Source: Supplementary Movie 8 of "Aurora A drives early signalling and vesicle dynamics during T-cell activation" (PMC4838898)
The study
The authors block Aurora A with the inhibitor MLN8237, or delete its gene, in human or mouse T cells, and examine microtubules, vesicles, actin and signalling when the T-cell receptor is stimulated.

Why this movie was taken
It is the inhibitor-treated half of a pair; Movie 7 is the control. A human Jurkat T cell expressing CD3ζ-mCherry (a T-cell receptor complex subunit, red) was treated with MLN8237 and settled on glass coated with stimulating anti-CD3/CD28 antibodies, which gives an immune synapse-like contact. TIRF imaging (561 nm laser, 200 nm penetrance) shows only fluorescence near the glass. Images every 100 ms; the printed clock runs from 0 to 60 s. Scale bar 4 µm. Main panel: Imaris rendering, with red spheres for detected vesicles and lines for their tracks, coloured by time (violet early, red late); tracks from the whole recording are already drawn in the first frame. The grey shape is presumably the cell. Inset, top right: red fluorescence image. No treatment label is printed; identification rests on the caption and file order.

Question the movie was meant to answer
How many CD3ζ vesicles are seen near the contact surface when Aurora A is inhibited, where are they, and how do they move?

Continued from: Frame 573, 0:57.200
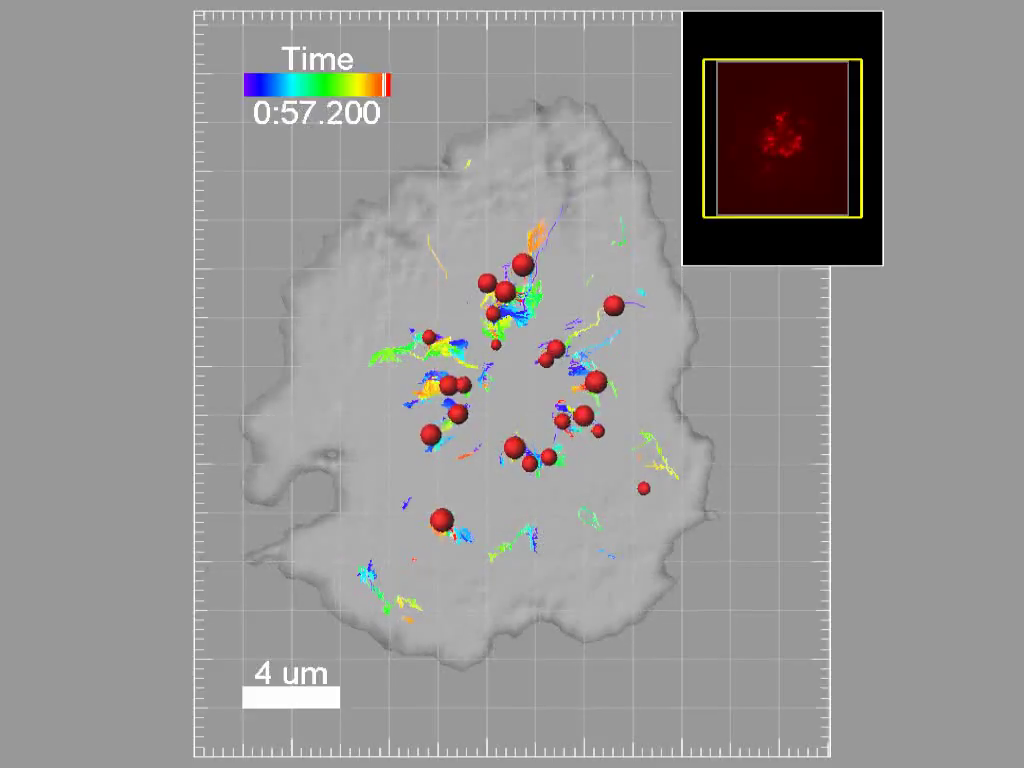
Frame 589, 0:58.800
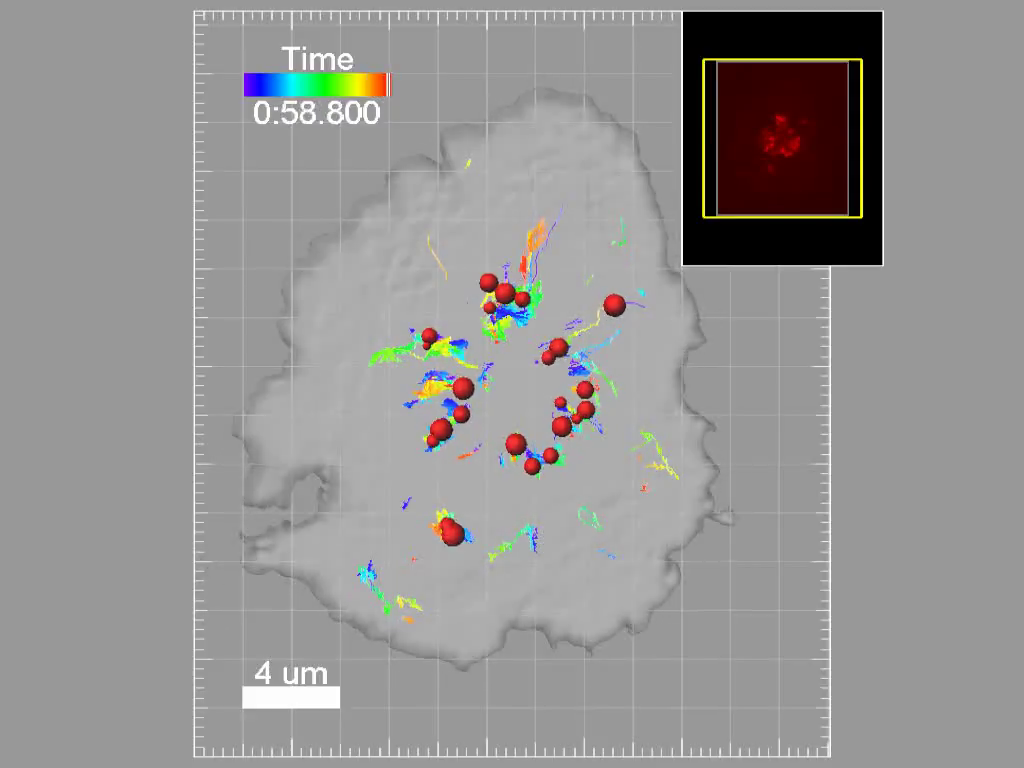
The cell keeps its CD3ζ ring in place while single vesicles shift within or beside it. The outermost vesicle of the upper cluster barely moves until 58.0 s, shows a small companion on its outer side at 57.6–57.8 s, and is resolved as a pair at 58.2–58.4 s. By 58.8 s only a spot about 1.3 µm nearer the centre remains. Most of that shift falls in a single 0.2 s step, which would need about 5 µm/s, faster than any run seen so far. Identity switching among close neighbours, as one leaves TIRF range and another enters it, is therefore more likely than a third dynein-driven retrieval.

Below the ring, one spot resolves into two, and the larger lies about 0.7 µm from the original site. The left-flank pair merges, separates and merges again within 1.6 s, which favours overlapping cargo over repeated fusion and fission. The right-margin vesicle disappears and returns at the same place, then is lost again, suggesting a tethered vesicle near detection threshold.

About 23 remain detected around the open centre. Near the movie's end, local motion dominates and fast runs have been few; whether Aurora A inhibition reduced transport still depends on the control.

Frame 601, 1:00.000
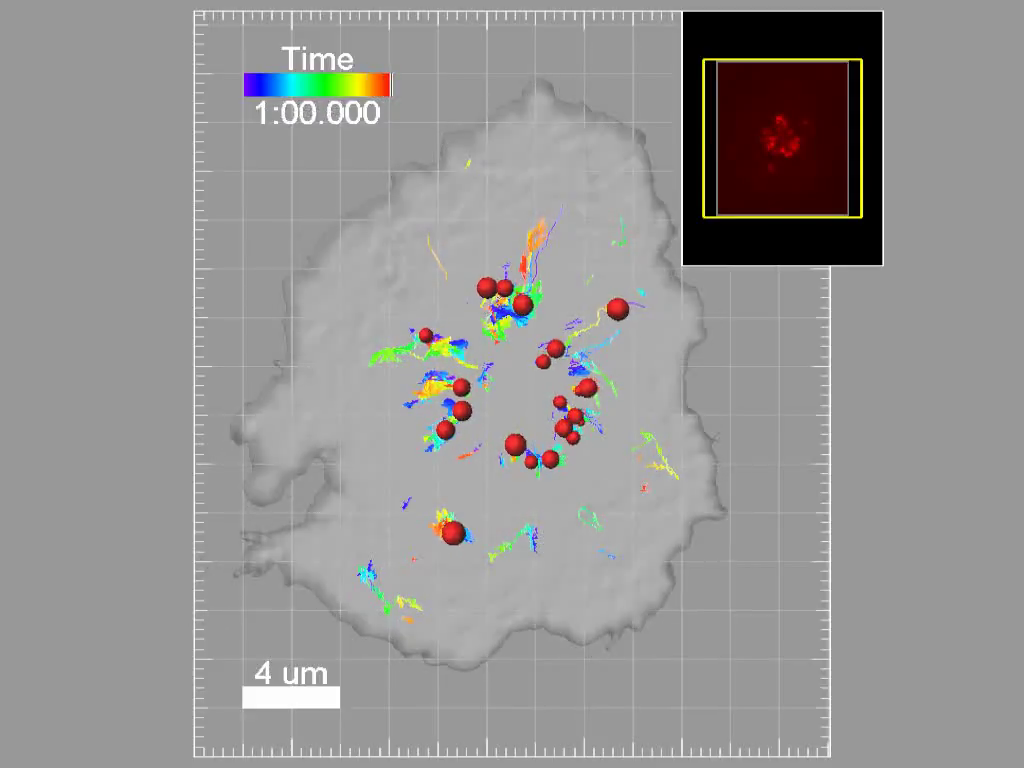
The cell ends the recording with its CD3ζ ring still gathered around an open centre, and no vesicle makes a directed run in this last 1.2 s. Most members shift by about 0.3 µm or less, as expected for tethered or paused cargo. The right-margin vesicle returns at 59.0 and 59.2 s, then is lost, again suggesting a tether near detection threshold. A small vesicle is detected only at 59.2 s, outward from the upper cluster, so a vesicle of the outer pair may have stayed out there, near the edge of TIRF range.

On the lower right flank, neighbouring spots regroup into several smaller ones, while the pair below the ring becomes one; overlap explains both more simply than fission or fusion.

About 20 vesicles remain, against 27 at the start. CD3ζ fluorescence above background has faded smoothly by about a third over the minute, so bleaching of dim vesicles below threshold probably explains part of the fall, though net departure is possible. If drug-treated, this cell retains clustered cargo and occasional fast inward transport; any reduction needs the control.

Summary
This spread Jurkat cell holds vesicular CD3ζ in a loose ring, roughly 6–7 µm across, near its activating contact. In other work, T-cell receptor recycling endosomes cluster beside the centrosome and motors carry cargo along microtubules to and from it (PMC5992405); here neither is labelled. One vesicle ran inward about 3.7 µm by 1.4 s (2.6 µm/s), a small one dashed inward at 0.4–0.6 s before being lost, and another ran about 1.9 µm inward between 49.0 and 49.6 s (3 µm/s) before detection was lost. Between 14.2 and 15.8 s a vesicle sped out of the upper cluster and back, about 1.3 µm out and 1.7 µm in, near 2 µm/s. These best fit motor transport, with dynein likely for the inward legs. Slower stop-and-go excursions at about 14–19 s and 44–58 s are consistent with alternating motors or shifting tethers. Most other vesicles stayed within about half a micrometre over seconds, as if paused, tethered or crowded. Vesicles also appeared and vanished without visible paths, probably by moving in depth or hovering near threshold. The ring and its vesicle-poor centre lasted to 60 s, while detected vesicles fell from about 27 to 20. No fusion or delivery was resolved.

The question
The movie shows about 20–31 CD3ζ vesicles near the contact: 27 at 0 s, about 31 at 18.8 s, 27 at 40.0 s, 24 at 50.4 s and 20 at 60 s. CD3ζ fluorescence above background fades smoothly by about a third, so bleaching probably explains part of the late fall; departure and overlap may add. Most vesicles lie in the central ring, with five well outside it at 0 s and two at 60 s. Most motion is local, and fast movements are few and brief: 0–1.4, 14.2–15.8 and 49.0–49.6 s, plus short dashes at 0.4–0.6 and 38.4–38.8 s. Directed transport is therefore reduced at most, not abolished, if this is the treated cell.

Against the control in Movie 7, measured the same way, this cell has fewer and more central vesicles: about 25 rather than 42 per frame, with roughly 19% rather than 67% lying more than 4.5 µm from the centre of the vesicle population. The control cell makes many long straight runs, outward as often as inward, including one of about 4 µm in 2.4 s. Automatic detection finds 36 candidate runs longer than 1.8 µm there and three here, one of which is probably an identity swap. This fits reduced peripheral transport under the drug, but it is one cell against one, with different cell shapes and brightness, so it cannot establish the effect alone.

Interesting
The vesicle-poor centre outlasts individual ring members. A centrosome, organelle or raised membrane might occupy it. Tracks in the control also converge on a central point, but vesicles enter it more often: its innermost micrometre holds over half the peak density, against less than a tenth here. Exclusion is not strict here either, since a vesicle lies near the centre's edge at 18.8 s. The cause is unknown; imaging centrosome, Golgi and membrane height together would test it.

The path of the first fast run appears to be used again, first by the fast excursion at 14.2–15.8 s and then from about 44 to 58 s, when spots move out and back within nearly the same radial corridor. A long-lived microtubule or bundle could serve both directions. The overlap of tracks is good evidence for a shared corridor, but only moderate evidence for one filament. Two-colour imaging with tubulin, plus acute dynein or kinesin inhibition, would test it.

One site below the ring holds a large CD3ζ spot, often resolved as a close pair, within about 0.8 µm of its starting place throughout, while a neighbour drifts and is lost. This suggests a durable tether, though vesicle replacement is possible. Photoactivating that spot, then disrupting actin or microtubules, would distinguish them.

